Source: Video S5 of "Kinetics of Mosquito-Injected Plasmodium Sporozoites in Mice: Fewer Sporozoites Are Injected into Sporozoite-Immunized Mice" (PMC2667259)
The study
The authors use fluorescence microscopy to follow Plasmodium berghei sporozoites delivered by Anopheles stephensi mosquitoes into the skin of control and immunized mice, and to test what anti-sporozoite antibodies do.

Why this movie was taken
It is an in vitro test without a mouse. An infected mosquito is immobilized on a slide, its feeding stylets placed under a coverslip, and it salivates into a drop of RPMI medium containing FITC-conjugated 3D11, a monoclonal antibody against the repeat region of the P. berghei CS protein. A companion movie uses FITC-conjugated BSA as control. Red: sporozoites expressing RedStar. Green: FITC-labelled antibody, in the medium or wherever it binds. The proboscis, entering from the top, appears orange-red (autofluorescence, according to the paper's other videos). In the companion movie the paper identifies a dark globule at the proboscis tip as saliva. Single panel, fluorescence stereomicroscope; each frame captured for 1 s; 60 frames, 2 min 22 s real time. No clock or scale bar visible in the supplied frames.

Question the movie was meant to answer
How do sporozoites move through the proboscis and into the medium when this antibody is present, and where does green label appear?

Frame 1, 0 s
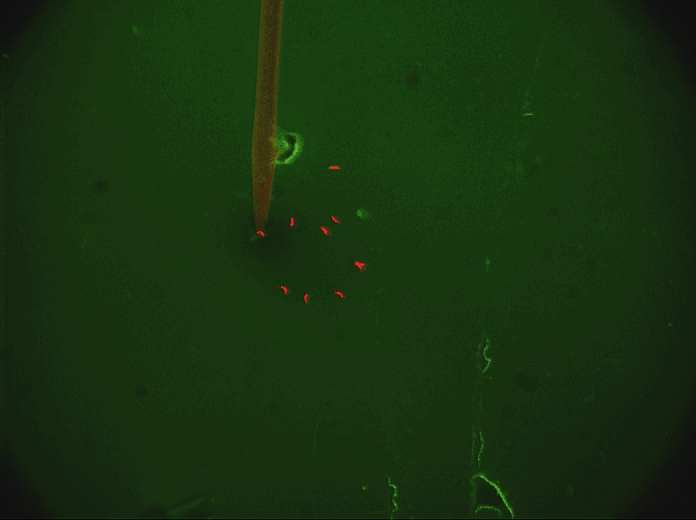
The mosquito is acting as a syringe for the parasite. *Plasmodium* sporozoites wait in the salivary glands, and when the mosquito salivates, its pump drives fluid down the narrow salivary canal of the hypopharynx, carrying them out. In skin they would then glide to find a blood vessel. CS protein densely coats each sporozoite, and 3D11 binds its repeats. From other work, such antibodies can cross-link the coat, provoke its shedding and stop gliding. Here the antibody meets parasites only where saliva meets medium, so the test is whether binding at that outlet alters their exit or leaves labelled CS material there.

Salivation has evidently already begun. About eight sporozoites or small clusters lie free in an arc within several body lengths of one another, and another sits at the stylet tip, either leaving or stuck there. Antibody signal is weaker around the tip, probably because unlabelled saliva has displaced or diluted the medium. The free parasites show RedStar but no obvious FITC coat, though bound antibody could be too faint against the labelled medium at this magnification. A small FITC patch beside the tip could be bound CS material; the bright ring against the proboscis shaft is more likely trapped medium or a bubble. One frame cannot show motility.

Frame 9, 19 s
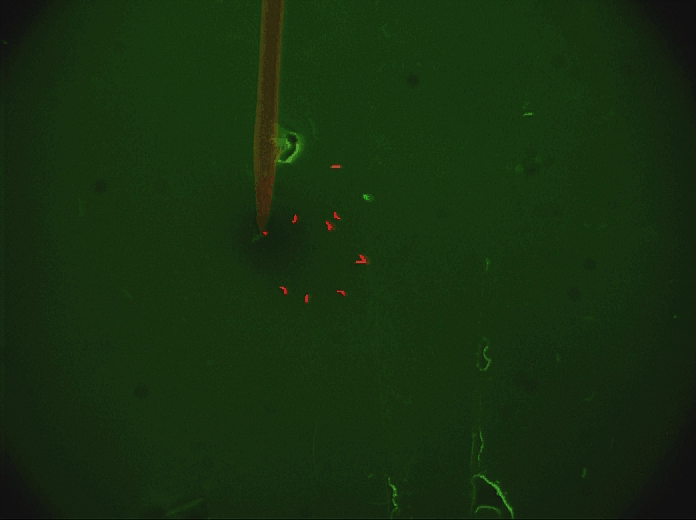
No sporozoite leaves the proboscis in this interval. The parasite at the tip stays there as the stylets shift slightly, which suggests that it is lodged or adherent, but from about 7 s its RedStar falls to roughly half while its free neighbours stay bright. Bleaching should have dimmed them all, so it is slipping behind the stylets, tilting, or losing RedStar from its cytoplasm. The small FITC patch beside it persists without clear growth. The antibody-poor zone also persists and looks slightly broader. Free IgG should diffuse back into so small a space within tens of seconds, so saliva is probably still seeping out around or past the parasite, though slow mixing with viscous saliva could also preserve the zone.

The ejected sporozoites keep their arc. Those on the side away from the tip creep less than a body length, while a nearby FITC-labelled particle drifts farther in roughly the same direction, so this is probably flow. One clump opens into a V, probably two parasites. Gliding sporozoites typically cover 1–2 µm/s, or a few body lengths here, and none does. Antibody could explain this, but so could poor attachment or unsuitable medium or temperature.

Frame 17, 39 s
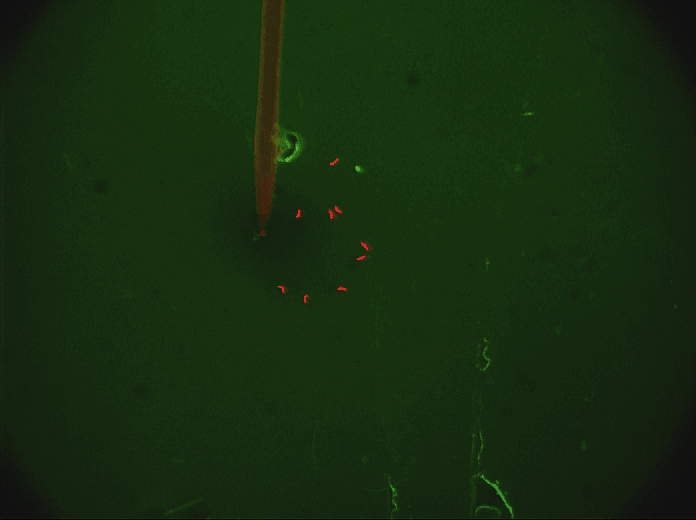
The mosquito probably keeps releasing saliva without delivering any more parasites. The antibody-poor zone around the stylet tip spreads, including to the far side of the proboscis, yet no new sporozoite appears outside. RedStar at the tip dims but stays in place, so that parasite has not been ejected; it may have tilted or slipped back slightly. The distal stylets look redder at the end, but this signal fluctuates and does not show sporozoites arriving. The small FITC patch at the tip does not grow.

The V-shaped clump separates into two sporozoites, confirming the earlier guess and giving about nine free parasites. The uppermost one pivots and others shift by about a body length or less, while the nearby FITC-labelled particle drifts nearly three. The sporozoites are therefore probably partly held by the glass or viscous saliva, or lie in slower fluid. None shows sustained gliding or an obvious FITC coat, but without the control this cannot be attributed to 3D11.

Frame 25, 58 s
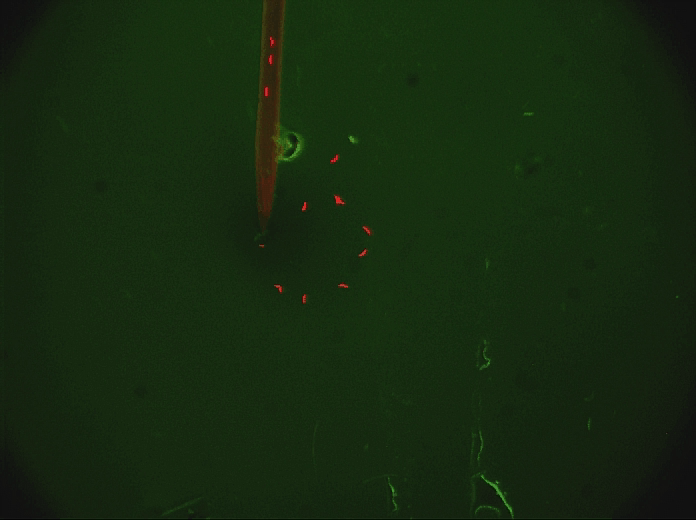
The mosquito's saliva flow now delivers a new batch of sporozoites, in a burst that then nearly stalls. Between about 41 and 46 s, RedStar appears in the upper shaft as stretched streaks, the blur of parasites moving during the exposure. By 51 s three distinct sporozoites lie in single file and then barely creep toward the tip. Stop-and-go movement along one line fits passive carriage by a pulsing salivary pump through the narrow canal, not gliding.

During the same burst the parasite held at the tip is freed: from about 46 s it slides through the FITC patch, showing RedStar and FITC together, and by 55 s it lies just outside. It comes out with only about a fifth of the RedStar it had at the start, so the loss happened mainly while it was held at the outlet. The mixed signal may be bound antibody or overlap with the patch, which stays at the tip.

The two sporozoites of the V keep moving apart, while two different neighbours in the arc come to overlap; antibody cross-linking is possible, but crowding by flow would look the same. Free sporozoites shift by up to one or two body lengths while the FITC particle drifts about three, again favouring flow over motility.

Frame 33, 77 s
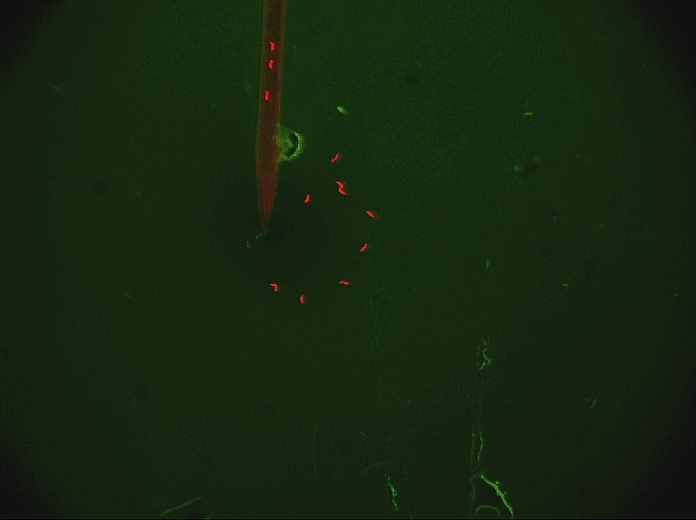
The mosquito's saliva flow has slowed to small pulses. The three sporozoites in the canal advance together by about half a body length, keep their spacing and release none of their number, as expected for passengers in one column of saliva.

Outside, the sporozoites nearest the FITC particle, the overlapping pair and the newly emerged parasite shift mainly before 65 s, nearly stall, then move again after 75 s. The particle follows the same timing. This is stronger evidence than before for flow rather than gliding, because motile parasites would not share each other's pauses. The pair opens end to end, so firm cross-linking by 3D11 now looks less likely, though a loose link remains possible.

The emerged parasite drifts one to two body lengths and shows FITC along with its dim RedStar after leaving the patch behind, so it probably carries bound 3D11. Its RedStar varies but does not fall much further here, and it was already dim while lying lengthwise beside the tip, so tilt alone explains the loss poorly. Damage and leakage of RedStar would fit, and cytoplasmic fluorescence loss is how antibody killing of sporozoites is scored in other work (PMC10468621), but the cause is not shown. The other free sporozoites still show no clear coat.

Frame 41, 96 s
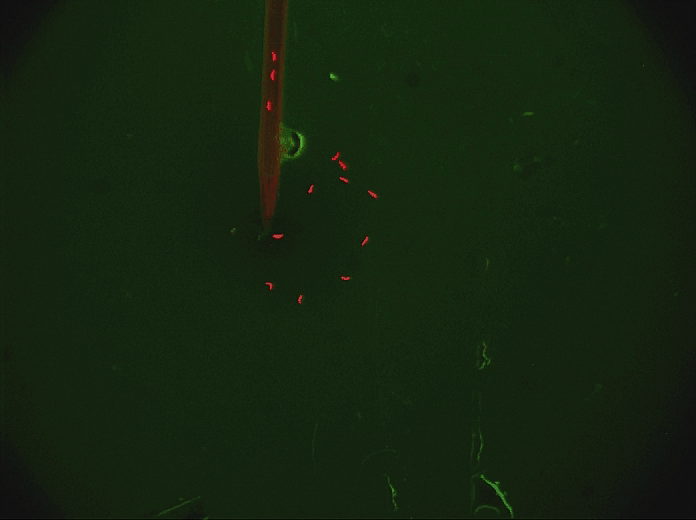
The mosquito delivers another sporozoite with a new saliva pulse. The three in the canal barely move until about 94 s, then advance together by about a body length as a RedStar streak appears at the tip; by 96 s a bright parasite lies just outside. All three remain inside, so it came from the distal stylets, where it was not resolved, and my earlier counts inside the proboscis were minimums. It passes the FITC patch without any obvious coat.

The previously emerged parasite drifts further away, now a small speck with FITC signal and almost no RedStar. Tilting alone explains this less well than before; antibody-labelled material with a damaged or lost cell is possible, but unproven.

The overlapping pair separates clearly, its leading member reaching the nearly stationary uppermost parasite, which argues further against firm cross-linking by 3D11. The FITC particle moves three to four body lengths, faster than any sporozoite, so flow still explains their movement better than gliding.

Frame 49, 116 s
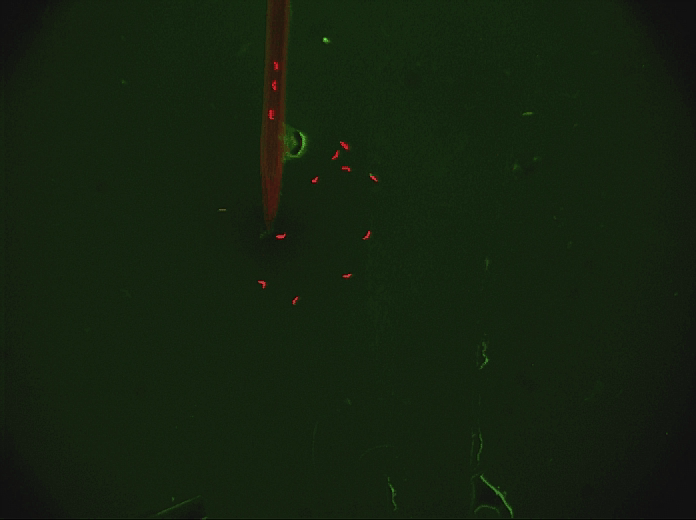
The mosquito moves saliva back and forth in the canal but delivers no new sporozoite. The three inside step forward by about half a body length at 99–101 s, slip back by nearly as much at 108–111 s, then advance about a body length by 113 s, with their spacing kept. The reversal suggests a brief backward draw, and moving together both ways is what passengers in one fluid column would do. The antibody-poor zone narrows somewhat, as if medium is mixing back in. The latest to exit stays by the outlet's FITC patch, probably stuck to the stylets or to CS material there.

The mobile free parasites and the FITC particle make their largest jump during the reversal, but they shift together toward the shaft side and up along it, not outward from the tip. That is bulk medium flow, only partly linked to the pump. The pair's leading member slides past the nearly stationary uppermost parasite, which is probably attached to the glass, so 3D11 does not bind them together on contact.

The faded parasite has drifted about two body lengths and now lies nearly full length with FITC along it, while its RedStar is about a tenth of its neighbours'. A coated sporozoite that has lost RedStar fits better than tilt. One free sporozoite shows FITC at one pole from 113 s, possibly bound 3D11; neighbours moving equally show none, so movement between exposures explains it less well.

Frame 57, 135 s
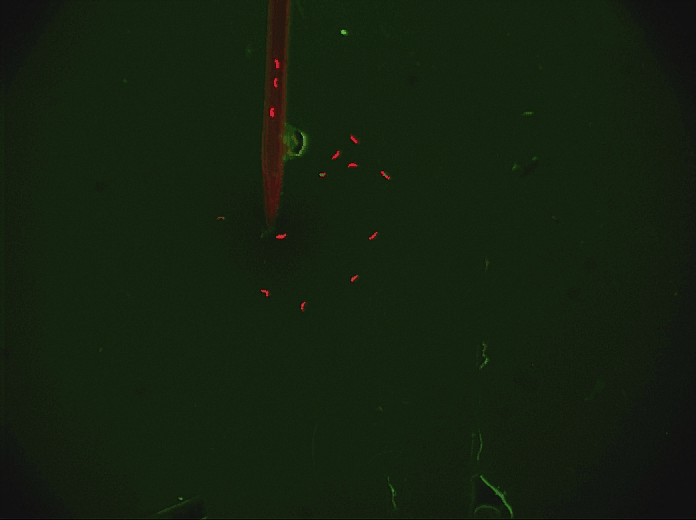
The mosquito delivers no new sporozoite, and its salivary pump may be nearly idle. The three sporozoites in the canal do not advance. The antibody-poor zone spreads slightly below and across the tip but does not deepen, so saliva may be seeping past parasites that hold to the wall, or saliva already released may simply be spreading. Most free parasites drift slowly away from the shaft and tip by about a body length, and the FITC particle by about two, in steady movement rather than pulses.

The sporozoite probably held by the glass and the one at the outlet stay put, as adherent cells would, and none glides.

FITC appears at one end of the free sporozoite nearest the shaft from about 123–125 s and dominates by 132 s as its RedStar dims and the cell looks shorter. That suggests the cell is turning end-on and uncovering bound 3D11; bright RedStar may mask thin coats elsewhere. The FITC on the outermost sporozoite does not disappear: it persists and by 132–135 s lies nearer mid-body, with RedStar on both sides, which misalignment between exposures would not produce. Local binding or gathering of 3D11-labelled CS protein is likely. The faded parasite lies lengthwise again with a little more RedStar, still far dimmer than its neighbours.

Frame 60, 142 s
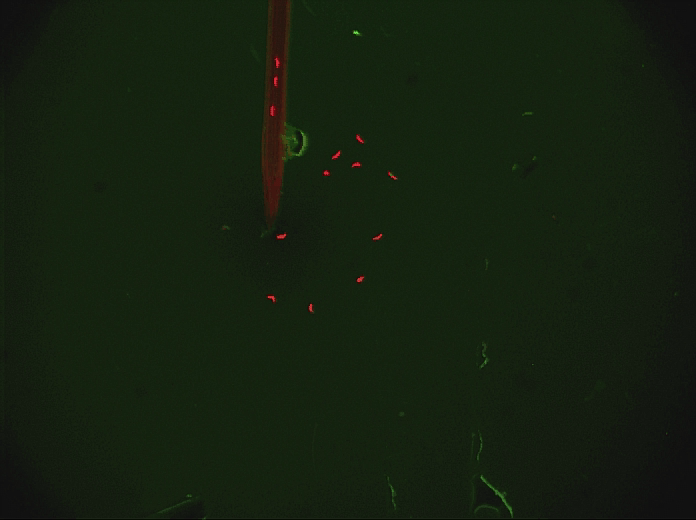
The mosquito delivers no further sporozoites as the movie ends. The antibody-poor zone persists around the tip, but the three parasites in the canal do not advance, so any saliva still leaving is not carrying them.

Outside, passive transport still dominates. Most free sporozoites drift up to about a body length, and the FITC particle slightly farther. All move broadly the same way, and even the faded parasite across the tip shifts back toward the shaft side while moving past the tip. That common direction suggests the medium itself is drifting. The parasite probably held by the glass and the one at the outlet stay fixed, and none glides.

The sporozoite nearest the shaft loses its FITC signal and regains RedStar by 137 s. Such quick reversal fits tilting or movement between exposures and is weak evidence for bound 3D11. The outermost sporozoite is stronger evidence, because its mid-body FITC is still there at 142 s, about half a minute after it appeared. The outlet's FITC patch remains without growing. In the companion BSA movie dozens of parasites come out and no such patch marks the tip, which fits an antibody effect on exit, but that is another mosquito and its parasite load may differ.

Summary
The mosquito's salivary pump carries *Plasmodium* sporozoites down the narrow salivary canal and, intermittently, into the antibody medium. At 0 s about nine parasites already lie free in an arc, with another held at the tip. That one loses most of its RedStar while held (about 7–30 s). By 41–51 s three more have streaked down the shaft and halted in single file, and during this burst the held parasite slips through the outlet's FITC patch, lying outside by 55 s. Another emerges at about 94–96 s from the distal stylets. The three in the canal advance in small shared steps, with a brief reversal at 108–111 s, until about 113 s, then stall and remain inside at 142 s.

Two parasites therefore leave during the movie, making about eleven outside. Saliva probably maintains the antibody-poor zone at the tip, which broadens slightly to about 58 s and narrows after 96 s; the whole field also dims through bleaching. Free sporozoites drift with shared timing and direction, one stays nearly fixed, probably on the glass, and none shows sustained gliding.

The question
Sporozoites move through the proboscis in single file, in bursts and pauses (41–51, 94–96 and 99–113 s), and leave one at a time. The held parasite at 0–43 s and the three still inside at 142 s show slow, incomplete delivery. FITC marks the medium, a small patch at the outlet from 0 s, the faded parasite after exit, and part of one free sporozoite from 113 s to the end. Most other free sporozoites show no clear coat, although thin binding could be missed.

In the companion BSA movie dozens of sporozoites come out, without a patch at the tip or lasting label on the parasites. In a second 3D11 movie of the paper, a FITC plug at the tip goes with sporozoites stalled inside, and one free parasite is coated. Together these fit antibody-bound CS material slowing exit. Here the patch does not grow or stop two parasites passing, and each movie shows one mosquito whose load may differ, so obstruction is likely but not proven. Lack of gliding cannot be credited to 3D11, because sporozoites in BSA also mainly drift.

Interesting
1. The three canal sporozoites keep their spacing, move back and forth together, then stop after 113 s. The pump may have paused, they may grip the wall while saliva slips past, or the outlet may be partly blocked. I have low confidence in any one. Labelled beads in saliva, imaged with 3D11, control IgG and BSA, would separate these.

2. The first parasite to exit loses about four fifths of its RedStar while still at the outlet, then carries FITC and stays dim even when lying lengthwise (58–135 s). That it is labelled and dim is fairly sure, and tilt explains it poorly. Anti-CS antibodies can kill sporozoites without complement or host cells (PMC11828480), and death is scored by loss of cytoplasmic fluorescence (PMC10468621), but injury in the stylets would look the same. A membrane-integrity dye with 3D11 and control IgG would test this.

3. One free sporozoite acquires FITC at one pole at 113 s, and by 132–142 s the label lies nearer mid-body. In other work anti-CS antibodies drive the coat toward the rear of the sporozoite (PMC10468621); here the poles cannot be told apart, so this is only suggestive. Confocal imaging with a marker of the front end would show which way the label moves.

